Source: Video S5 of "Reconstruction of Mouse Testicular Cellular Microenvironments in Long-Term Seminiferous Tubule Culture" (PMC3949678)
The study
The authors plate short pieces of mouse seminiferous tubule, let the cells spread into a mixed co-culture without sorting or purifying them, and follow the cells over weeks. The cultures contain Sertoli cells, peritubular myoid cells, fibroblasts and spermatogonia.

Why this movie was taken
To test the response of the co-culture to angiotensin II, 100 nM (label in the frames). A separate movie shows a vehicle (PBS) control. Live phase-contrast imaging with a 10X objective at 37°C; there is no fluorescent marker, so cell types cannot be told apart by colour. Single panel, one field. The caption gives one frame per 5 s for 5 min after exposure (the methods say one per 10 s); the file has more frames than that implies, so some may be repeated or blended. The picture appears to be a recording of a computer screen. A small clock is at lower left and a 0.2 mm scale bar at lower right. Mouse strain, donor age and culture age are not stated, and no structure is labelled.

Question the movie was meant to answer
Do the cells or their arrangement change during the minutes after angiotensin II is added, and if so, how, where and when?

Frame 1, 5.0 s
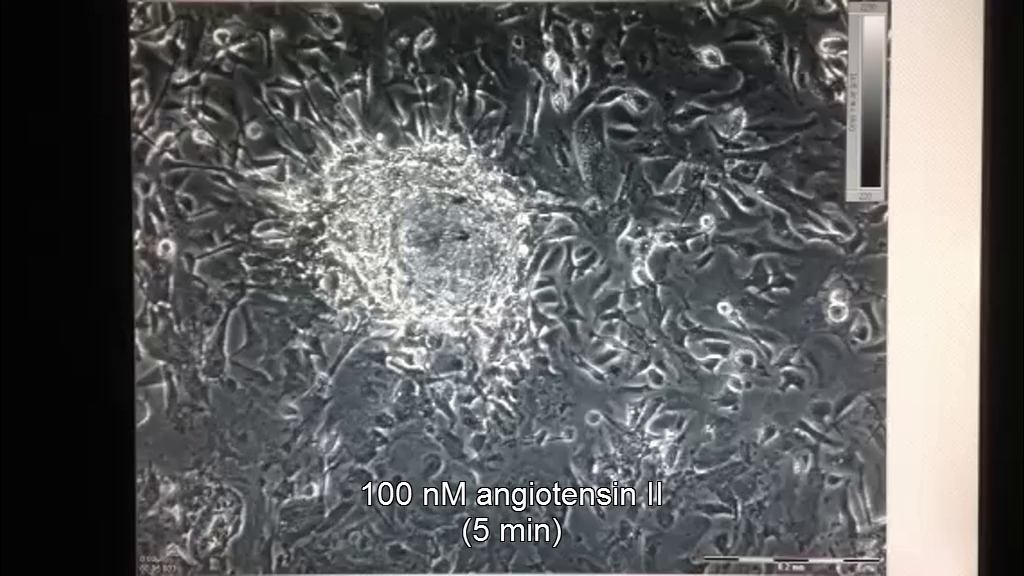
The culture is a mixed testicular community grown out of seminiferous tubule fragments. In the intact testis, peritubular myoid cells wrap the tubule like smooth muscle and squeeze it, Sertoli cells form the supporting epithelium inside, and spermatogonia rest on the basement membrane between them. Here some cells have gathered into a compact mound about 0.25 mm across, so thick that its phase-bright rim and grainy centre hide individual cell borders. Elongated cells radiate from its edge, as if anchoring it to the spread cells around it. Their spindle shape suits myoid cells or fibroblasts, and the mound may hold Sertoli cells, but phase contrast alone cannot assign these identities. The scattered round, bright cells could be germ cells, dividing cells or loosely attached dying cells.

Angiotensin II tests whether this assembly still has a contractile arm. In other work on myoid and smooth muscle cells, the peptide acts through AT1 receptors and Gq to raise calcium, which activates myosin light-chain kinase and actomyosin within seconds to minutes. If that pathway works here, the radial cells might shorten or the mound tighten. At this first time point the cells are still spread and the mound's radial attachments are intact, giving the baseline; one frame cannot show whether tension is already rising.

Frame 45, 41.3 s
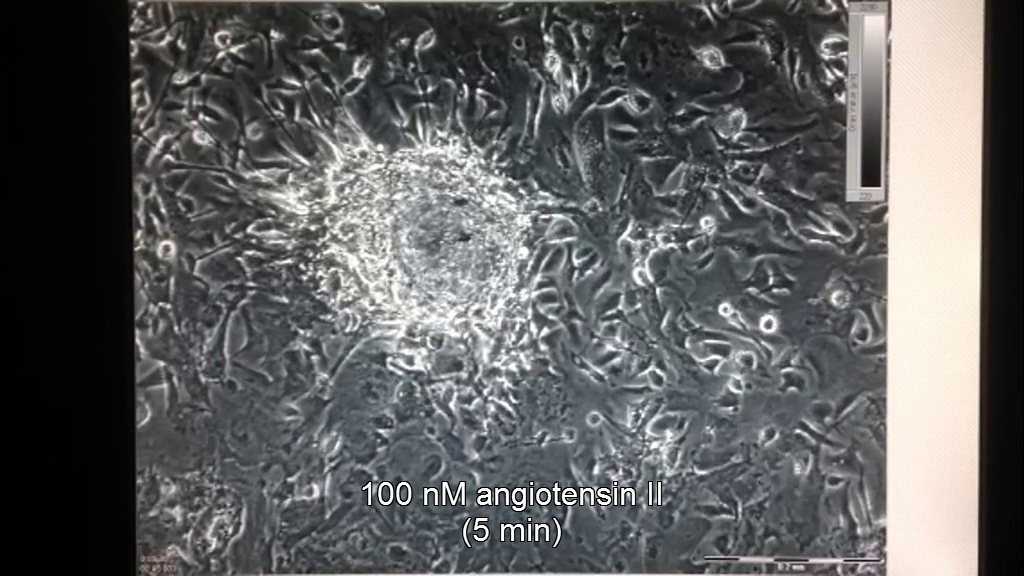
The mound is already tightening on its spindle-rich side, slowly and unevenly. Over about 36 s the rim with the densest radial spindle cells creeps inward by roughly 2 to 3 µm, and by up to about 6 µm at single points, faster in the first 20 s than afterwards. The rim running from there toward the large granular cell moves 1 to 2 µm, and the opposite rim hardly at all. This exceeds the shift of about 1 µm shared by the whole field. The spindles look longer and straighter, which fits a contracting mound stretching its anchors better than the anchors shortening. Just beyond this rim one cell margin pulls back by about 7 µm and the cell begins to round up; most spread cells farther away keep their outlines. Actomyosin shortening is the likely cause, but without frames from before the addition, motion already under way or stirred up by it remains possible.

The most conspicuous event is passive. A round cell leaves its partner on a granular spread cell, travels about 80 µm in roughly 12 s, and stops beside another round cell, where its blurred disc sharpens as it settles. Several micrometres per second is far too fast for crawling, so fluid moved it, probably stirred by the addition. This supports loose attachment for that cell, not an angiotensin response.

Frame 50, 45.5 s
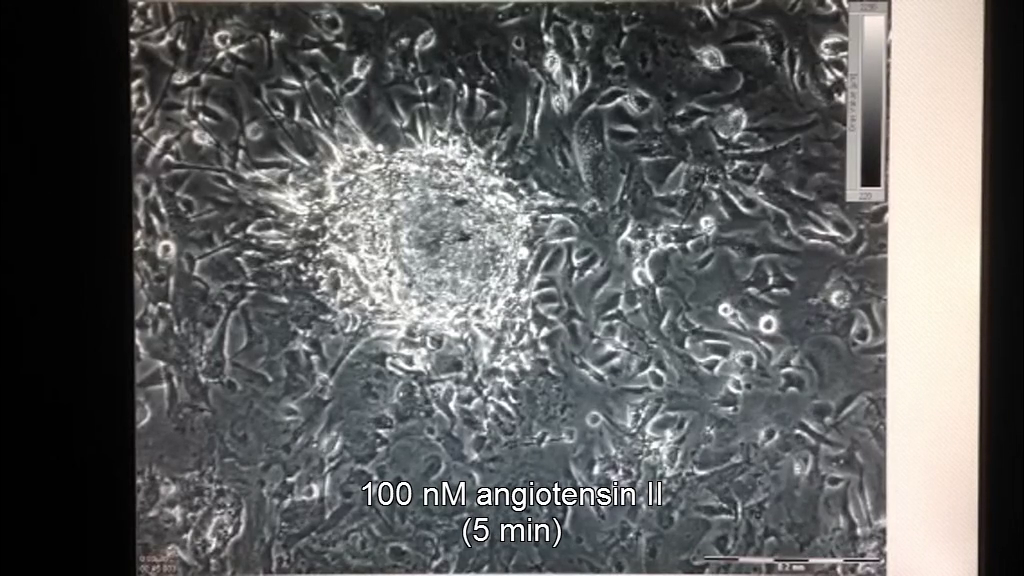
The community holds its shape over these four seconds, which is too short a stretch to test the slow creep of the mound's rim. The rim, the grainy centre and the radial spindle cells move by no more than about 0.5 µm, and the spread cells beyond them keep their outlines, so there is no sudden twitch. At the rate of the preceding half minute, roughly 0.1 µm per second, the rim would have advanced by less than 0.5 µm. The stillness therefore says nothing against a continuing pull, and nothing springs back to suggest relaxation. Actomyosin may be taking up load against firm adhesions, but phase contrast shows position, not force. So short a stretch may also contain only one or two independent exposures.

The two neighbouring round cells, including the one that had drifted in, also stay in place and remain sharply bright. Local flow has probably subsided, or the newcomer has caught on the surface; a few still seconds do not show firm adhesion.

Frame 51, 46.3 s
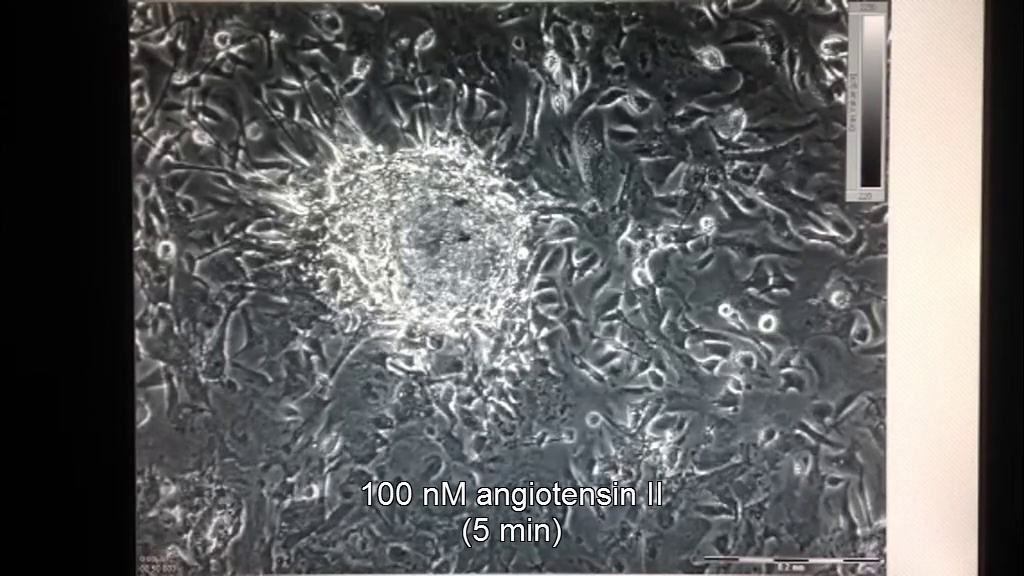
The community did not visibly change shape over this step, about 5 s by its own clock. The mound keeps its outline, and its two dark central spots and the bright round cells on its rim hold their places to well within 1 µm. The radial spindle cells keep their length and attachments, and neighbouring cells open no new gaps. Small differences in the mound's grainy texture do not add up to a shared inward movement.

By about 50 s on the clock, then, no rapid, coordinated shortening has occurred. That argues against a fast twitch, but not against the slow inward creep of the spindle-rich rim, which would advance by only a few tenths of a micrometre here. In smooth muscle, calcium can rise and myosin become phosphorylated before firmly anchored cells shorten measurably, so a slow, loaded contraction is still the likelier reading of that creep. The two neighbouring round cells also stay put, consistent with the local flow having subsided.

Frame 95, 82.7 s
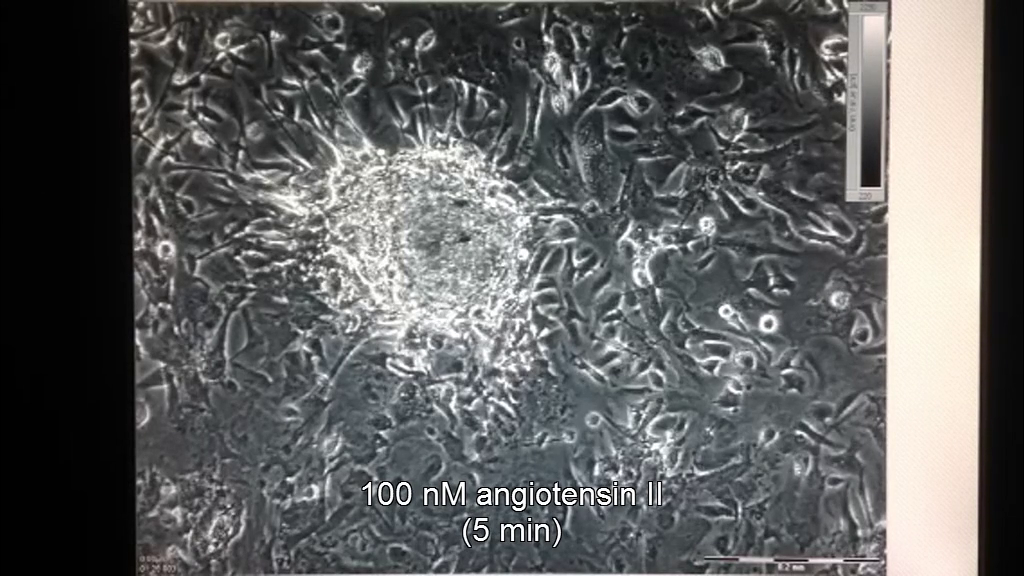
The mound keeps tightening on its spindle-rich side, but more slowly than at the start. Over about 36 s its rim there and the stretch leading toward the large granular cell creep inward by another 1 µm or so, and by up to about 3 µm at single points, while the opposite rim barely moves. The whole field also drifts by a little under 1 µm, so only the excess counts as contraction. The radial spindles on the moving side stay attached, as though the mound were pulling on its anchors. Well away from the mound, near the two bright round cells, a thin dark process joining two spread cells thins and withdraws during the last 20 s, leaving a gap between them.

A pull that is steady over tens of seconds and slows with time suits actomyosin shortening against increasingly taut anchors, probably driven by calcium and myosin phosphorylation in myoid-like cells within the mound. Uneven anchorage could explain the asymmetry. The lost process may be a first sign that spread cells are pulling too, or an ordinary edge retraction. Neither calcium nor cell identity is visible, and linking the movement to angiotensin II needs a vehicle comparison over these same early seconds.

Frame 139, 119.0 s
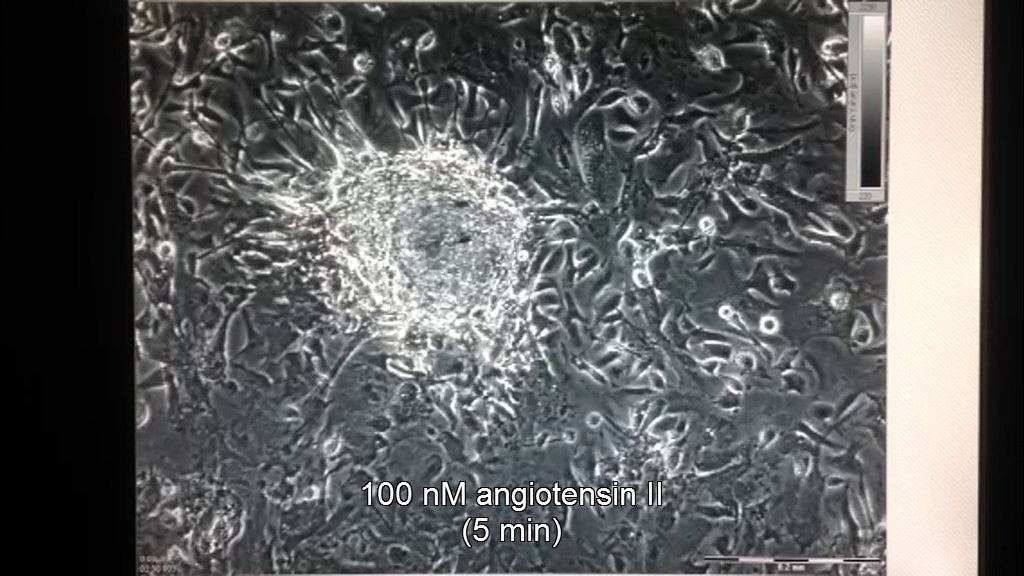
The pull now shows among the spread cells as well as in the mound. About 150 µm outside the mound's rim, next to the large granular cell, a small group of flattened cells draws together. A nearly horizontal cell border swings to an oblique line and brightens along its edge, shifting by roughly 10 µm or more, while smooth, flat areas beside it become more distinct. The change builds mostly over the first 20 to 25 s and is then largely held, without springing back.

Gradual, sustained shortening suits actomyosin in a myoid cell or contractile fibroblast pulling on attached neighbours. The brighter edge probably means the margin has thickened as it retracted. The mound adds little clear movement of its own, and many cells around this group stay put, so neither drift nor a uniform pull from the mound explains it. Cells probably respond at different times, according to receptor level, contractile machinery or anchorage. Spontaneous edge retraction remains possible without the PBS comparison.

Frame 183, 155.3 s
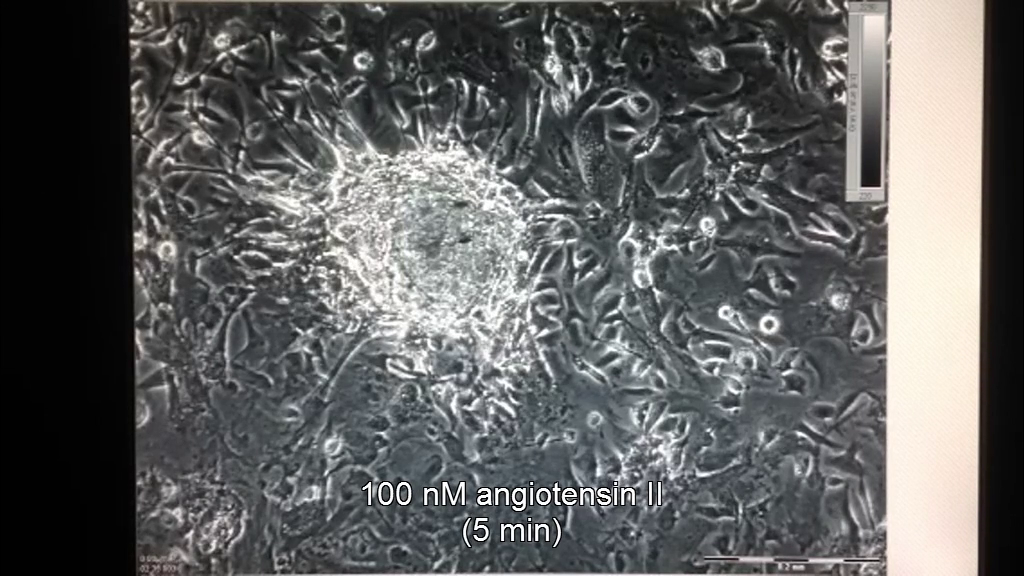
Contraction now appears in a second outlying group, with no collective squeeze of the culture. Roughly 200 µm from the mound, a granular cluster of spread cells gathers inward: its nearer edge moves about 7 µm toward the centre, mostly in the first half minute, and its grainy mass becomes denser and brighter. A thin process that ran to it from a small round cell fades and is lost at about the same time, while that round cell stays put. Farther from the mound than the large granular cell, the group that drew together earlier continues to gather round its junction by a few micrometres and does not revert. Gradual, held shortening suits actomyosin in myoid-like cells or fibroblasts, each group starting on its own schedule; passive collapse after a process let go is also possible.

Below the attached bright pair, an oblique granular strap of tissue roughly 100 µm long keeps its course, and the margins beside it shift by no more than about 2 µm. The mound's rim nearest the large granular cell draws in by 1 to 3 µm, but elsewhere the rim hardly moves and the radial attachments persist. The two bright round cells hold position, so this is not field drift. Attributing any of it to angiotensin II still needs the PBS control.

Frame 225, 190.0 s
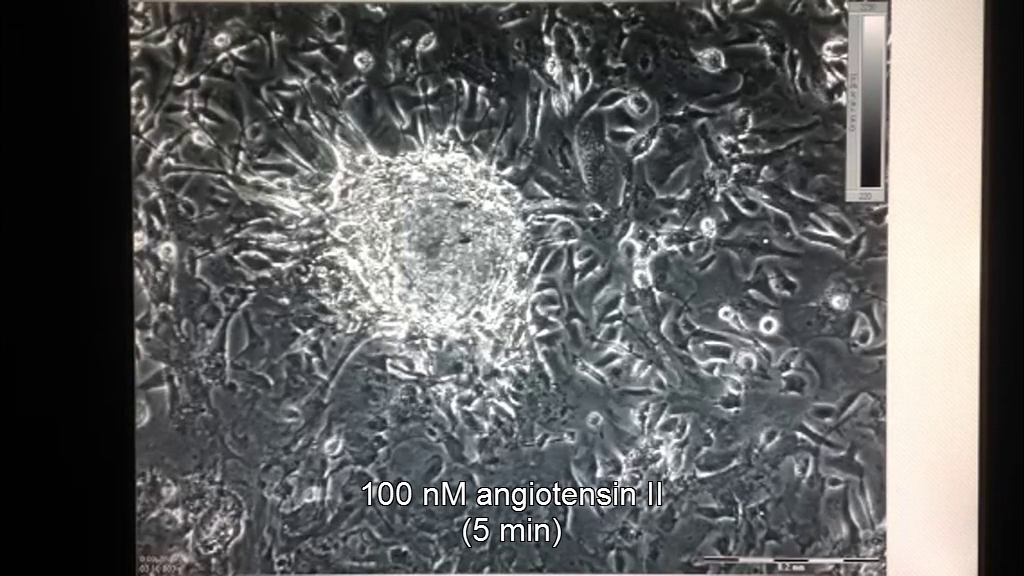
The mound is now nearly still, while the outlying cells are finishing their own contraction. Over about 35 s the mound's outer rim, its two dark central spots and the bases of the radial spindle cells move by about 1 µm or less beyond the field's drift, and the spindle-side edge of the pale centre stays put. In the junction group beyond the large granular cell, however, a smooth, flattened cell folds up over roughly 10 s midway through the interval: its thin sheet retracts and its margins close into a compact bright knot, which then persists. The granular cluster farther from the mound tightens by another 2 to 3 µm and slows.

The cell that balled up probably let go of part of its attachment while under tension, since the change is quick compared with the earlier creep. The mound's rim shows no sign of springing back, and its spindles remain stretched and attached. In smooth muscle, tone can outlast the first calcium rise because Rho kinase restrains myosin phosphatase; the same may happen here, although firm adhesions or passive settling would also hold the shape. The two bright round cells stay put, so the remaining activity is local and not a shift of the field.

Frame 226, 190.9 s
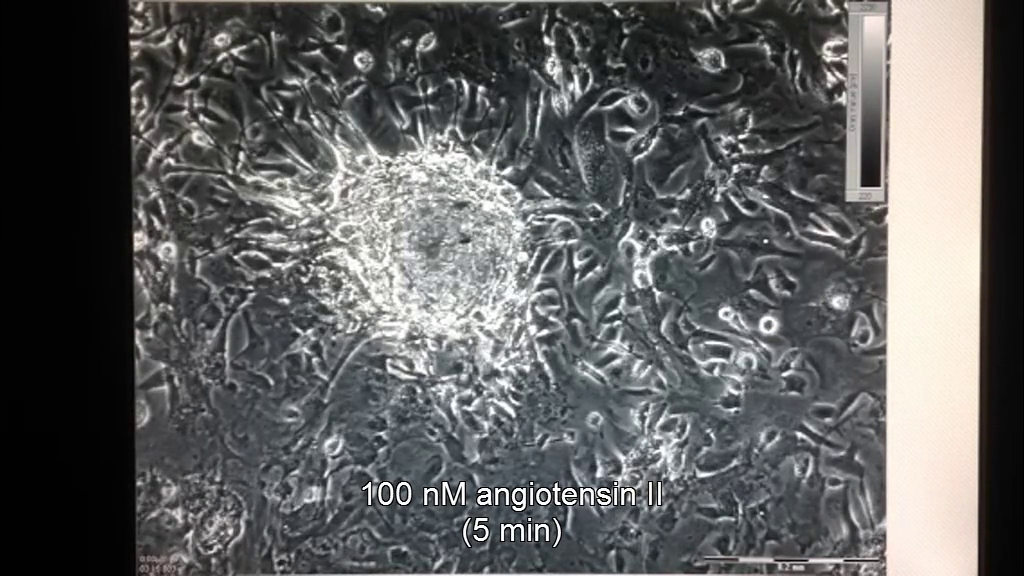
The culture holds its shape over this short step, which probably spans no more than one new exposure. The mound's rim and two dark central spots stay in place, and its radial spindle cells remain stretched and attached. The oblique granular strap keeps its length and course, and the curved margins of its flattened neighbours neither advance nor spring back. The round cells also stay put, so there is no sign of renewed flow or detachment. Slight differences in the mound's grain have no shared direction, so they do not show further bunching.

This rules out a visible twitch or abrupt release at this moment, but it cannot separate the possible explanations for the held shape. Slowly cycling actomyosin could be keeping up tension against firm adhesions, or active pulling may have ended with the cells resting in their new positions. A slow relaxation would need a longer interval to show.

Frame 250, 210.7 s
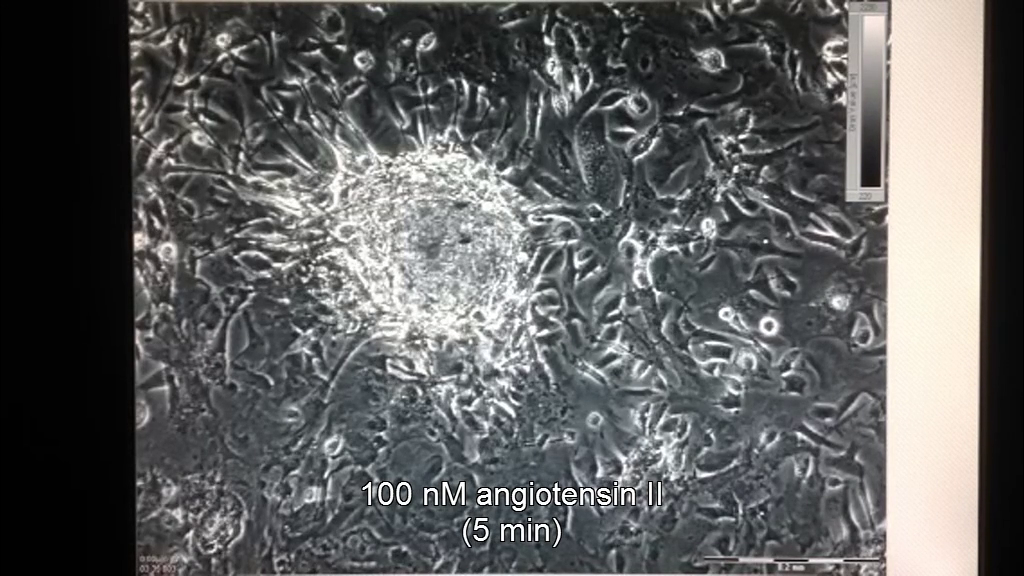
The community largely holds its contracted arrangement for another 20 s. Most of the mound's rim moves by less than 0.5 µm, its two dark central spots stay in place, and the radial spindle cells remain straight and attached. The exception is the short stretch of rim nearest the large granular cell, which creeps inward by about 1 to 2 µm as thin processes bridging to its neighbours become more distinct. The edge of the pale centre stays put. Among the spread cells, the oblique strap and its neighbours' margins keep their positions, as do the round cells, and the outlying groups show no recoil.

At the pace seen around 80 s, the spindle-rich rim would have moved only about 0.5 to 1.5 µm in this time; it moved less, so the first pull has probably spent itself. In other cells, AT1 receptors desensitize through phosphorylation and β-arrestin binding (PMC6691095), yet any waning signal here has not produced visible recoil. Persistent actomyosin tension could explain that, but so could adhesions that have settled around the new shape; phase contrast shows position, not force.

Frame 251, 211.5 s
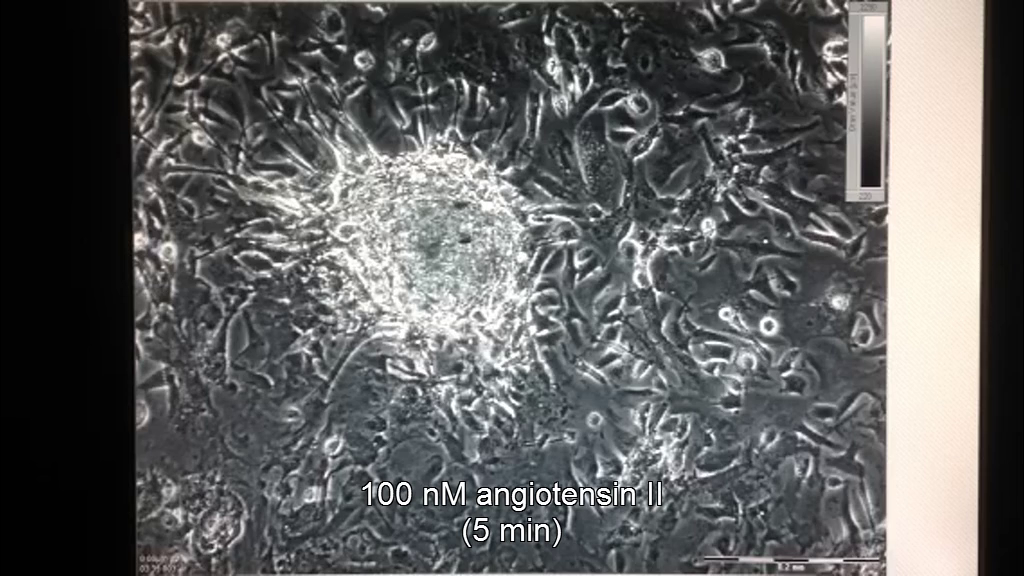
The culture holds its contracted arrangement across this step of under a second, which can contain at most one new exposure. The mound's rim and two dark central spots, the spindle cells anchored at its edge, the oblique strap and the margins of its flattened neighbours all keep their positions, as do the round cells. The mound's centre differs slightly in tone and grain, but without any shared inward movement; a recording shift explains this better than bunching tissue.

No cell or attachment gives way abruptly, so adhesions are still bearing whatever load remains. At the creep rates seen so far the mound would have moved less than about 0.1 µm, too little to see, so this stillness adds almost nothing to the choice between sustained actomyosin tension and cells resting in their new positions. It also says nothing about whether angiotensin signalling is waning.

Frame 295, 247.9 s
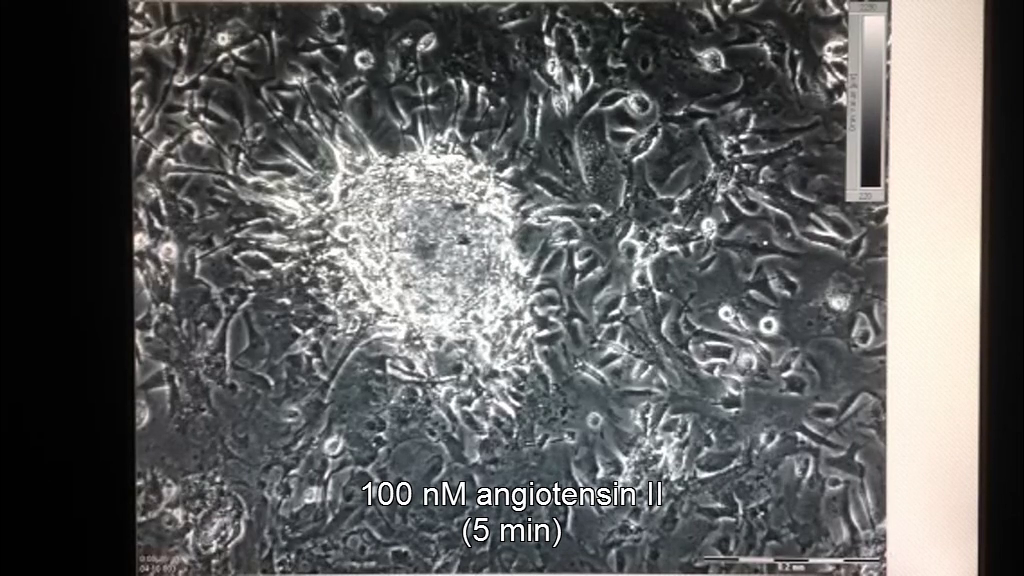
The mound is tightening again, now on the side facing the large granular cell, which barely moved during the first pull. The rim there starts to draw inward about 5 s into the interval, moves fastest over the next 20 s at up to about 0.5 µm per second, and ends roughly 6 to 8 µm farther in, with points moving 10 µm or more. A dark gap opens between it and the neighbouring spindle cells. The neighbours hold their places, so this is not drift. The pull reaches into the mound: the dark central spot nearer the spindle-rich side shifts about 3 µm away from the retracting edge, while the other moves about 1 µm. The bright round cell on that rim blurs into the edge and is no longer distinct, probably carried in with it.

This is several times faster than the earlier creep and decays after a sharp start, which would fit actomyosin tension shortening the tissue after one or more adhesions slipped or gave way under load. The apparent plateau was therefore a pause on this side, not the end of the response. In the separate PBS movie, clocked over similar minutes, the rims of two mounds moved no more than about 1 to 2 µm, so a retraction of this size is not routine; one control field still cannot exclude a chance release.

